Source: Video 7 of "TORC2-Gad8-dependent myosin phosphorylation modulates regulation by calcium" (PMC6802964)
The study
The authors study Myo1, the only class I myosin of the fission yeast Schizosaccharomyces pombe, and its calmodulin-type light chains Cam1 and Cam2. They ask how calcium and phosphorylation of the Myo1 neck (serine 742) affect these proteins in growing cells and in cells going through mating, meiosis and spore formation.

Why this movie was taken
It is one of a set of four matching movies (Myo1, Cam1, Cam2, actin) comparing vegetative and meiotic cells in one field. The cells are cam2.gfp: Cam2, a calmodulin-like protein, carries GFP, so brightness reports where Cam2 is. Live widefield fluorescence, one grey channel, one panel; each frame is a maximum projection of 13 z-slices, so depth is flattened. The red arrow was added by the authors to mark meiotic cells; the caption does not say which other cells are vegetative or meiotic. Stated interval 650 ms per frame; the file has 89 frames but only about 30 distinct, so images repeat and the total time is unsure. No clock or scale bar.

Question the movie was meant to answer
How does the Cam2 signal behave over time in vegetative and in meiotic cells, and does it differ between them?

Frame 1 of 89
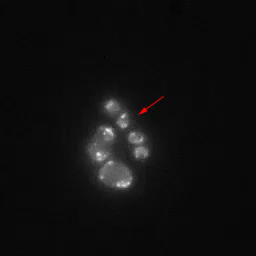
Cam2 is a calmodulin-like light chain that can bind the neck of Myo1, the class I myosin that links membrane to actin. In growing fission yeast, earlier work places Myo1 and Cam2 at endocytic patches, where branched actin helps bend the plasma membrane inward. These patches gather at growing tips or the division site and turn over within tens of seconds. After mating and meiosis, forespore membranes wrap the four nuclei and build spores inside the mother cell, now an ascus. The movie asks whether Cam2 is as dynamic there as at vegetative patches.

The largest cell keeps Cam2 in bright cortical foci, densest at one end with a few elsewhere, over an even cytoplasmic pool. That is the polarised endocytic pattern, so this cell is probably vegetative. Near the arrow, Cam2 is concentrated in four small rounded bodies in a curved row, as spots and partial rims. Their number and arrangement suggest four developing spores of one ascus, with little Cam2 left in the cytoplasm around them. The neighbouring elongated cell or pair has two bright clusters with a dimmer zone between; its stage is unclear. One projected frame cannot separate spore-surface from internal Cam2, or show whether any focus is moving.

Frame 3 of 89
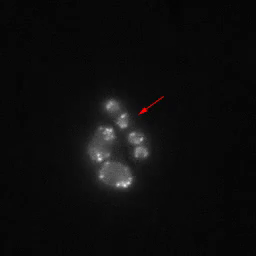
Cam2 is already being redistributed among cortical foci in the probably vegetative cell, while its polarity holds. The densely decorated end stays the brightest, but its foci change in relative brightness, the focus facing the elongated neighbour fades, and the one on the flank persists. Local loss without a change in the cytoplasmic pool fits individual endocytic patches, each at its own stage of gaining or losing Myo1-bound Cam2; one fading focus could also be inward movement.

The elongated cell or pair changes most. Its upper bright streak is replaced by several separate foci and its lower cluster by a tight pair, so these are probably groups of patches rather than single structures.

The four putative spores keep their places and overall Cam2 content. One spot in the third from the far end looks more compact and brighter, but this frame is slightly sharper, so I would not call that turnover yet. Nominally only about 1.3 s separates the images, too short to compare lifetimes.

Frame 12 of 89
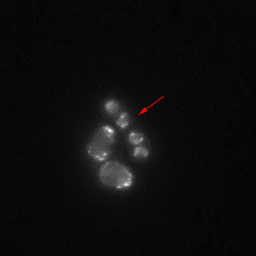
Cam2 now turns over visibly at the poles of the two larger cells, while the putative spores largely hold their pattern. In the largest cell Cam2 first spreads from the rim into a broad cluster across the dense pole, then draws back to foci along its edge; the spread was probably patches on the upper or lower cortex, flattened by projection. The flank focus that had persisted fades away, and another appears beside the pole and then dims into the rim. The pole stays rich in Cam2 as its foci are replaced, so polarity probably outlasts individual patches through continual recruitment of Myo1 and Cam2.

The elongated cell does the same at both ends: separate foci give way to a compact bright patch at one and a short cortical arc at the other. An even cytoplasm joins them with no bright band between, so this is probably one cell with bipolar growth rather than a pair.

In the spores, the two main spots of the third and the lobed fourth remain recognisable, suggesting slower exchange. Near-complete rearrangement in a nominal 6 s is plausible for staggered patches, because isolated Cam2 events in the study's companion TIRF movie stay above half-maximum for about 10 s. The true interval is still unsure, but all cells share one clock.

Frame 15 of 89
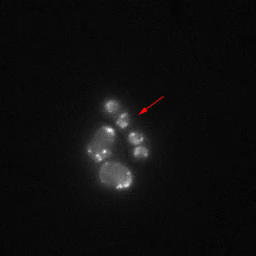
Patch recruitment in the elongated cell is now outpacing loss at one end. The short cortical arc nearest the largest cell resolves into a bright focus on one side and a tight pair at the tip, and the weak spot on the far flank strengthens. Several endocytic sites have probably loaded Myo1 and Cam2 almost together. The brightest focus lies inside the outline, so it could be a patch on the upper or lower cortex, flattened by projection, or a vesicle moving inward with Cam2 still attached. At the opposite pole, a fainter inner spot is lost while the cortical patch persists.

In the largest cell Cam2 evens out along the dense pole: the dominant focus loses some as its neighbour nearer the tip gains, and a weak focus on the adjacent flank strengthens slightly. Recruitment therefore stays within the polarised zone.

The putative spores barely change: the third keeps its two spots and the fourth its lobes. Because they look no sharper, focus alone is unlikely to explain the new foci, and the contrast in turnover strengthens.

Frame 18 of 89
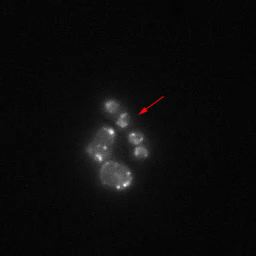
In the elongated cell, Cam2 may now be leaving the cortex on a vesicle, though new sites fit as well. The bright inner focus near the end facing the largest cell is replaced by a dimmer one farther from that tip, the direction expected of a vesicle pulled inward by actin. In fission yeast Myo1 stays at the membrane as the vesicle internalises (PMC4527290), and the study's companion TIRF movie is described as showing Cam2 going in with it. However, a second, faint inner focus appears at a similar depth with no bright precursor, so some inner foci probably form in place, and one focus fading as another forms would look like movement. The far-flank spot recently gained largely fades, while the tip pair and opposite pole stay bright.

The largest cell's polar band breaks into separate foci as the Cam2 between them dims, and its flank focus strengthens. Neighbouring patches are probably out of phase.

The putative spores keep their main spots and lobes through this, again suggesting slower Cam2 exchange than at vegetative-like patches.

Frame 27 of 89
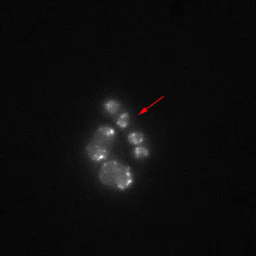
Cam2 keeps cycling through the endocytic zone of the largest cell, and the active sites shift along its pole. The bright foci at the far tip give way to a fainter cluster, while Cam2 gathers into a row of foci along the adjacent flank. The polarised zone is therefore probably a field of sites firing at different times. A lone focus near the opposite end came and went, so occasional recruitment also occurs away from the pole.

In the elongated cell, the inner focus faded almost in place. This weakens my earlier suggestion of an inward-moving vesicle, although Cam2 may simply have left a vesicle that had already stopped, or the focus may have moved in depth. Cam2 dimmed at the pole farther from the largest cell and then reformed a bright focus there, while the near pole stayed strongly labelled.

The third putative spore keeps both spots, but the upper loses some of its Cam2 while the outer holds steady, so their balance shifts. The second and fourth keep their lobes, so exchange looks slower, not absent.

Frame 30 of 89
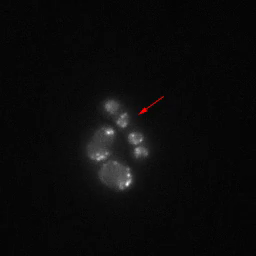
Within single patch clusters, Cam2 now passes from site to site, so neighbouring endocytic sites look staggered rather than synchronised. At the elongated cell's pole nearest the largest cell, the dominant focus dims while its neighbours strengthen, leaving a group of more equal foci. At the opposite pole, the inner member of a pair becomes the brighter one and the outer fades. The weak foci farther inside both ends are lost, so Cam2 becomes more confined to the poles.

The largest cell keeps its active flank while the tip cluster dims further, supporting the shift along the pole. Its brightest focus sits slightly nearer the tip, but a neighbouring patch loading Cam2 would look the same as movement.

The putative spores change little. In the second, the two lobes look like several small spots, but the one facing the elongated cell has been strengthening slowly over many images, so its Cam2 redistributes gradually rather than in a sudden step. The third keeps its spots and the fourth its lobes, so the slower exchange still holds.

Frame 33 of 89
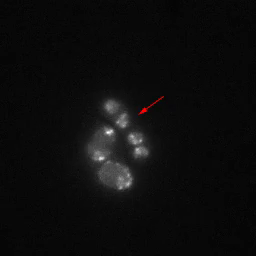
The largest cell's flank sites now lose Cam2 together, and its endocytic activity spreads back across the pole. The two bright flank foci fade markedly, while dimmer foci appear farther inside the outline and one strengthens again at the tip. The earlier shift toward the flank therefore looks like a temporary fluctuation, not a lasting move of the growth zone. The inner foci could be new patches on the upper or lower cortex or vesicles carrying Cam2 inward; projection cannot separate these.

At the elongated cell's pole facing the largest cell, the group of similar foci is reduced to one dominant patch with a diffuse haze behind it. Its opposite pole stays bright, so the two ends probably cycle independently.

In the second putative spore, the spot facing the elongated cell continues its slow gain while the far spot weakens, so Cam2 there redistributes, but gradually. The third keeps its two main spots and the fourth its lobes, so the contrast in turnover remains.

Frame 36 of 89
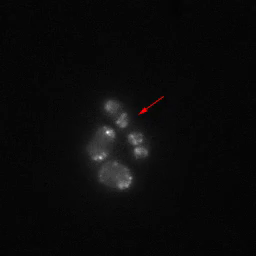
Cam2 draws back toward the poles of the elongated cell, where single endocytic sites now stand out. At the end facing the arrowed ascus, a bright double patch becomes one compact focus with a much weaker neighbour: the outer site has probably released its Cam2 while the inner one stays loaded. At the opposite end, the haze behind the dominant patch clears and fainter foci flank it along the cortex. That haze was therefore probably patches or vesicles that have since lost Cam2.

In the largest cell the inner foci and tip foci merge into a diffuse polar cluster, while one flank focus stays distinct, so the polarised zone persists as its sites change.

The third putative spore's outer spot fades and its remaining Cam2 forms a short streak, so my two-spot landmark is less stable than I implied. The second's spots blend back into lobes, but the whole field is dimmer and smoother, so part of this may be focus or bleaching. The four-body arrangement and the fourth's lobes persist.

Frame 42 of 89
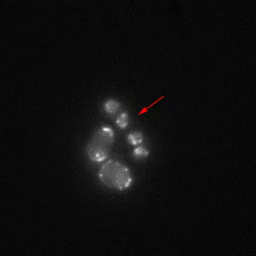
Endocytic recruitment has returned to the cortex in both larger cells, with new sites replacing the clusters seen before. In the largest cell, the diffuse polar cluster first weakens, then resolves into a row of foci along the pole's edge. The inner Cam2 clears, as expected if it sat on short-lived patches or vesicles. A focus also builds at the opposite end and another on the flank, so polarity biases recruitment without confining it to one pole.

At the elongated cell's pole facing the ascus, the compact focus broadens and then gives way to a bright bar at the very tip, probably several sites loading Cam2 together. The other pole dims, then gains a cortical arc and an inner focus, again out of step with the first.

The putative spores keep their arrangement, but the third redistributes its Cam2. Its upper spot weakens while a streak on the side facing the elongated cell strengthens, also relative to the cytoplasm of the largest cell, so this is more than a brightness change. The whole field dimmed and then recovered, so focus or intensity variation, not bleaching, explains the dimming, and the smaller changes in the second and fourth are weak evidence.

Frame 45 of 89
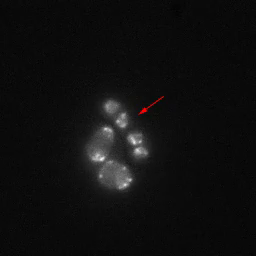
Cam2 leaves several endocytic sites at one end of the elongated cell while neighbouring sites load elsewhere. At the pole facing the ascus, the bright tip bar breaks into dimmer foci, with one still at the tip and others on the shoulder. This supports the bar being several sites that loaded close together and are now losing Cam2. At the opposite pole, the distinct inner focus blends into an irregular cluster as a cortical focus beside the largest cell brightens. Inward vesicle movement is not needed to explain this.

In the largest cell, the row on the pole's flank is reduced to one focus, while Cam2 builds into a bright band closer to the tip. Active sites have shifted back along the pole, as before. The focus at the opposite end persists, so not every site turns over at the same pace.

The second putative spore keeps its three spots and the fourth its lobes. In the third, the spots sharpen into a short streak and a separate dot, a smaller change than at the vegetative-like poles.

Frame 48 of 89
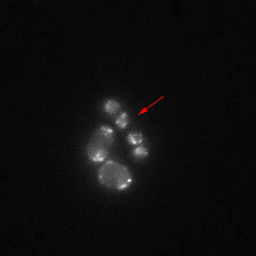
Cam2 in the largest cell condenses onto two strongly loaded sites at its active pole. The compact focus on the pole's flank brightens and the band near the tip becomes a short cortical bar, while weaker foci between and just inside them dim. This is probably some endocytic patches still recruiting Cam2 as neighbours release it. The isolated flank focus also fades, as does the one at the opposite end, so the persistence I noted there was only a slower loss.

In the elongated cell, the pole facing the ascus loses its bright tip focus while one on the shoulder nearest the ascus strengthens. At the other pole, the cortical focus beside the largest cell dims and an inner focus stands out again. It could be a new patch on the upper or lower cortex or a Cam2-carrying vesicle.

The second putative spore keeps its three spots and the third its streak and dot. The fourth's lobes soften, possibly through focus, so exchange there still looks slower.

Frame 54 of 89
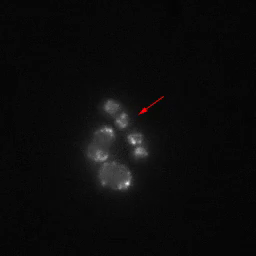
Endocytic recruitment in the largest cell fills the gap between its two loaded sites, then those sites let go. Cam2 first spreads from the flank focus to the tip bar as a continuous cortical crescent, which then collapses to one bright focus in the formerly dim stretch, with weaker foci toward the tip. Staggered loading and release by closely packed patches explains this best. Lateral sliding is less likely, because the gap filled while both ends were still labelled.

At the elongated cell's pole facing the ascus, the shoulder focus strengthens into a close pair, then gives way to a row of small foci curving along the cortex. At the other pole, the inner focus dims into a loose cluster, so a short-lived patch or a vesicle losing Cam2 remains possible.

In the third putative spore, the streak condenses into one compact spot with a faint separate neighbour. The spot gains relative to the cytoplasm of the larger cells even though the whole field ends dimmer, so Cam2 is probably still accumulating there. The dot beside it weakens and the second keeps its spots. These changes remain slower than at the vegetative-like poles.

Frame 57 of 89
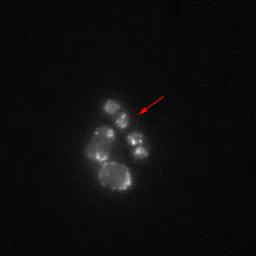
Cam2 switches between concentrated and distributed patterns at the poles of both larger cells, in opposite directions. At the elongated cell's pole facing the ascus, the row of small foci clears from the tip, leaving one compact cluster on the shoulder nearest the ascus and a small new focus on the far flank. Most tip sites have probably released Cam2 while a few neighbours stayed loaded or loaded afresh; the cluster lies slightly inside the outline, so inward-moving vesicles could contribute. At the other pole, the loose cluster resolves into a bright inner focus and a short bar beside the largest cell.

In the largest cell, the single dominant focus gives way to a crescent from flank to tip, much like the earlier one. The same stretch of cortex is therefore probably reused by successive patches.

The third putative spore keeps its main spot while its dot brightens again, and the fourth's inner lobe brightens. Both gain more than the slight rise in the larger cells' cytoplasm, so Cam2 is probably redistributing within these spores, although their layout holds.

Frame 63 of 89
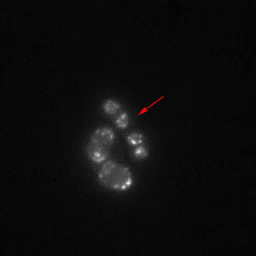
The largest cell resolves its polar crescent into separate endocytic sites, as expected if that band was closely packed patches at different stages. Cam2 breaks first into an irregular cluster with foci inside the outline, then concentrates in a few bright foci along the tip while the adjoining flank dims. Weaker spots also appear toward the opposite end, some apparently inside the cell. These are probably patches on the upper or lower cortex or Cam2-carrying vesicles, again showing recruitment beyond the dominant pole.

At the elongated cell's pole facing the ascus, Cam2 leaves the compact cluster and the small far-flank focus, and several weak foci remain. The other pole keeps a bright inner focus, now slightly farther from the tip, above a fainter cortical arc. Inward vesicle movement is possible, but a new neighbouring patch would look similar.

The fourth putative spore keeps concentrating Cam2 in its inner lobe, by roughly a quarter relative to the larger cell's cytoplasm. The third holds its main spot and dot nearly steady, and the second its main spots. Cam2 patterning there still outlasts the clusters at vegetative-like poles, though this does not exclude exchange within persistent spots.

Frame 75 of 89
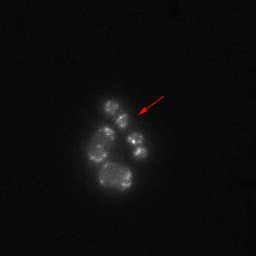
The elongated cell swaps a strongly loaded internal Cam2 structure for a row of cortical sites at its pole facing the largest cell. The inner focus first brightens, then dims and lies progressively farther from the tip, until only a faint trace remains. That repeated inward displacement fits a vesicle losing Cam2 better than the single jumps I doubted earlier, although successive patches on the upper or lower cortex could mimic it. Meanwhile a bright cortical focus appears and gives way to a curved row at the tip. At the opposite pole, foci on the far flank fade and Cam2 builds into a cluster nearer the ascus, again out of step.

The largest cell loses its two dominant tip foci. Weaker sites and inner foci replace them, spread along the same pole, so polarity again outlasts its patches.

The second putative spore makes its largest change so far, within one image step: its three-spot pattern becomes a shifted upper spot and a lower one, while its outline stays put. The other spores hold their patterns, so whole-field focus or drift is unlikely; either Cam2 redistributed or the spore rolled slightly. The third keeps its bright spot throughout. Rearrangement in the ascus is slower overall, but not always gradual.

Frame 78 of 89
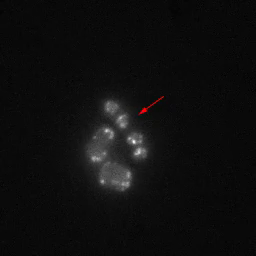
In the elongated cell, Cam2 concentrates onto fewer, more strongly loaded endocytic sites, while the largest cell's pole changes little. At the elongated cell's pole facing the largest cell, the curved row contracts to a compact bright group on one side of the tip, while the focus at the row's other end stays nearly in place. The faint inner trace is gone, as expected if a vesicle had shed its last Cam2, though a fading patch would look the same. At the opposite pole, the cluster gives way to a bright tip focus and a short arc on the shoulder nearest the ascus, and a small site appears on the far flank.

In the largest cell, the weak focus at the less active end brightens in place and briefly becomes its strongest single focus. Recruitment there recurs, although the main pole still holds more Cam2 across its several sites.

In the third putative spore, the weaker neighbour of the dominant spot strengthens a little, also relative to the cytoplasm, so Cam2 may be building at a second site there. The second holds its new two-spot pattern and the fourth keeps its streak-like lobe.

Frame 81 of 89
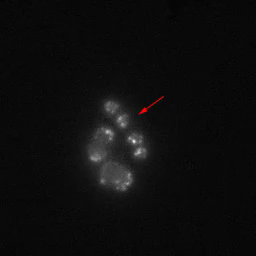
Cam2 at the largest cell's active pole is spread over a crescent of small endocytic sites. The flank and tip stay labelled while additional small foci appear around the tip, probably because patches release Cam2 as neighbours begin loading. The focus at the opposite end dims in place, another round of gain and loss there.

At the elongated cell's pole facing the largest cell, the focus beside that neighbour disappears and the compact group becomes one smooth patch, so Cam2 is now confined to the tip. At the other pole, the tip focus broadens and joins a chain along the shoulder nearest the ascus, a small site appears beside it, and the far-flank site nearly vanishes. The two ends still change independently.

The third putative spore keeps its dominant spot and its weaker neighbour; both hold steady relative to the cytoplasm, as the field dims slightly. In the second, the lower spot becomes more compact and gains on the upper one. The fourth keeps its lobes and the first stays dim and even. Slower Cam2 rearrangement in the ascus still holds.

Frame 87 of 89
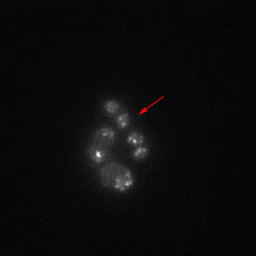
Cam2 condenses onto one very bright internal structure in the elongated cell's pole facing the largest cell, now the brightest focus in the field. The smooth tip patch first splits into several foci, then most tip signal drops as the inner focus brightens farther from the tip. A lone vesicle shedding Cam2 should not brighten, so several vesicles gathering, or patches loading together on the upper or lower cortex, fit better. This focus lies almost exactly where earlier bright inner foci stood at this pole, which favours a reused cortical site or a stationary structure over vesicles and weakens my single-vesicle reading of the earlier one. The opposite pole loses its bright chain, leaving weaker foci.

In the largest cell, the crescent becomes foci scattered across the same pole, many inside the outline. The focus at the opposite end persists briefly, then disappears, leaving Cam2 strongly polarised.

The third putative spore keeps its dominant spot and neighbour, the second its two spots with the lower now the stronger, and the fourth its lobes. Through the movie, Cam2 rearranges more slowly there than at the vegetative-like poles, though exchange within persistent spots remains untested.

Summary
Cam2, a calmodulin-like light chain, joins Myo1 at endocytic patches in growing fission yeast, according to earlier work (PMC4527290). The largest cell, probably vegetative, keeps Cam2 in foci biased to one pole throughout. Individual foci come and go: the active stretch shifts to the flank by frame 27 (nominally 17 s), re-forms along the pole edge by frame 42 (27 s), concentrates at the tip by frame 63 (40 s) and scatters across the pole by frame 87 (56 s). Polarity therefore outlasts the patches, probably through staggered recruitment and release. The elongated cell recruits Cam2 at both ends, mostly out of step, and finishes with one very bright inner focus.

The four rounded bodies near the arrow, probably spores of one ascus, hold their places. Cam2 inside them redistributes mostly slowly: in the third, an early upper spot is replaced over about frames 27 to 57 by a bright one facing the elongated cell, and the fourth builds a bright inner lobe by frame 63. The second changes abruptly once, between frames 72 and 75.

The file holds 30 distinct images, each repeated. Polar foci stay above half their peak for a median of three images, while most bright, isolated Cam2 events in the companion TIRF movie last about 10 s by that measure. This favours about 2 s per image and a total near one minute over 650 ms per image and 20 s, but does not prove it.

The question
Largely answered for this field. At vegetative-like poles Cam2 is highly dynamic: patterns in consecutive images correlate at 0.76–0.81, against 0.95–0.97 in the second to fourth putative spores. Bright spots there stay above half their peak for 6 to 30 images (median 14, mostly cut off by the movie's ends), against a median of 3 at the poles. Cam2 in the spores is not fixed, because spots change number, position and balance. All cells share one clock, so the relative difference is sound. Absolute lifetimes are not established, nor is exchange within persistent spots; in vegetative patches Myo1 itself recovers within 1–2 s of bleaching (PMC6977972), so a lasting spot need not hold the same molecules. Cell stages are inferred, only one putative ascus is seen, and projection hides depth.

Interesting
1. Bright inner foci recur at almost the same place near the elongated cell's pole facing the largest cell (frames 42, 63, 87). A reused patch site on the upper or lower cortex, gathered vesicles, or Cam2 puncta without Myo1 could explain this; such puncta form when Cam2 cannot bind Myo1 (PMC4527290). Low confidence in any; z-resolved imaging with Myo1 and an endocytic membrane dye would separate them.

2. Cam2 is concentrated in the putative spores, with much weaker signal between them. Earlier work reports that meiosis induces Cam2 and that it joins Myo1 and actin at the leading edge of the forespore membrane (PMC9214231). No clear ring is seen here, so these spores are probably past membrane closure. Spores may capture most Cam2, or the surrounding ascus cytoplasm may have been lost. Following Cam2 from meiosis onward with a forespore-membrane marker and a free fluorescent protein would test this.

3. The spores differ: the first stays dim and fairly even while the third develops a strong spot. They could differ in maturation or in Myo1 binding, but depth or focus could contribute. Low to moderate confidence. Imaging Myo1 and Cam2 together in three dimensions across many asci, with photobleaching of single spots, would test this and measure exchange.

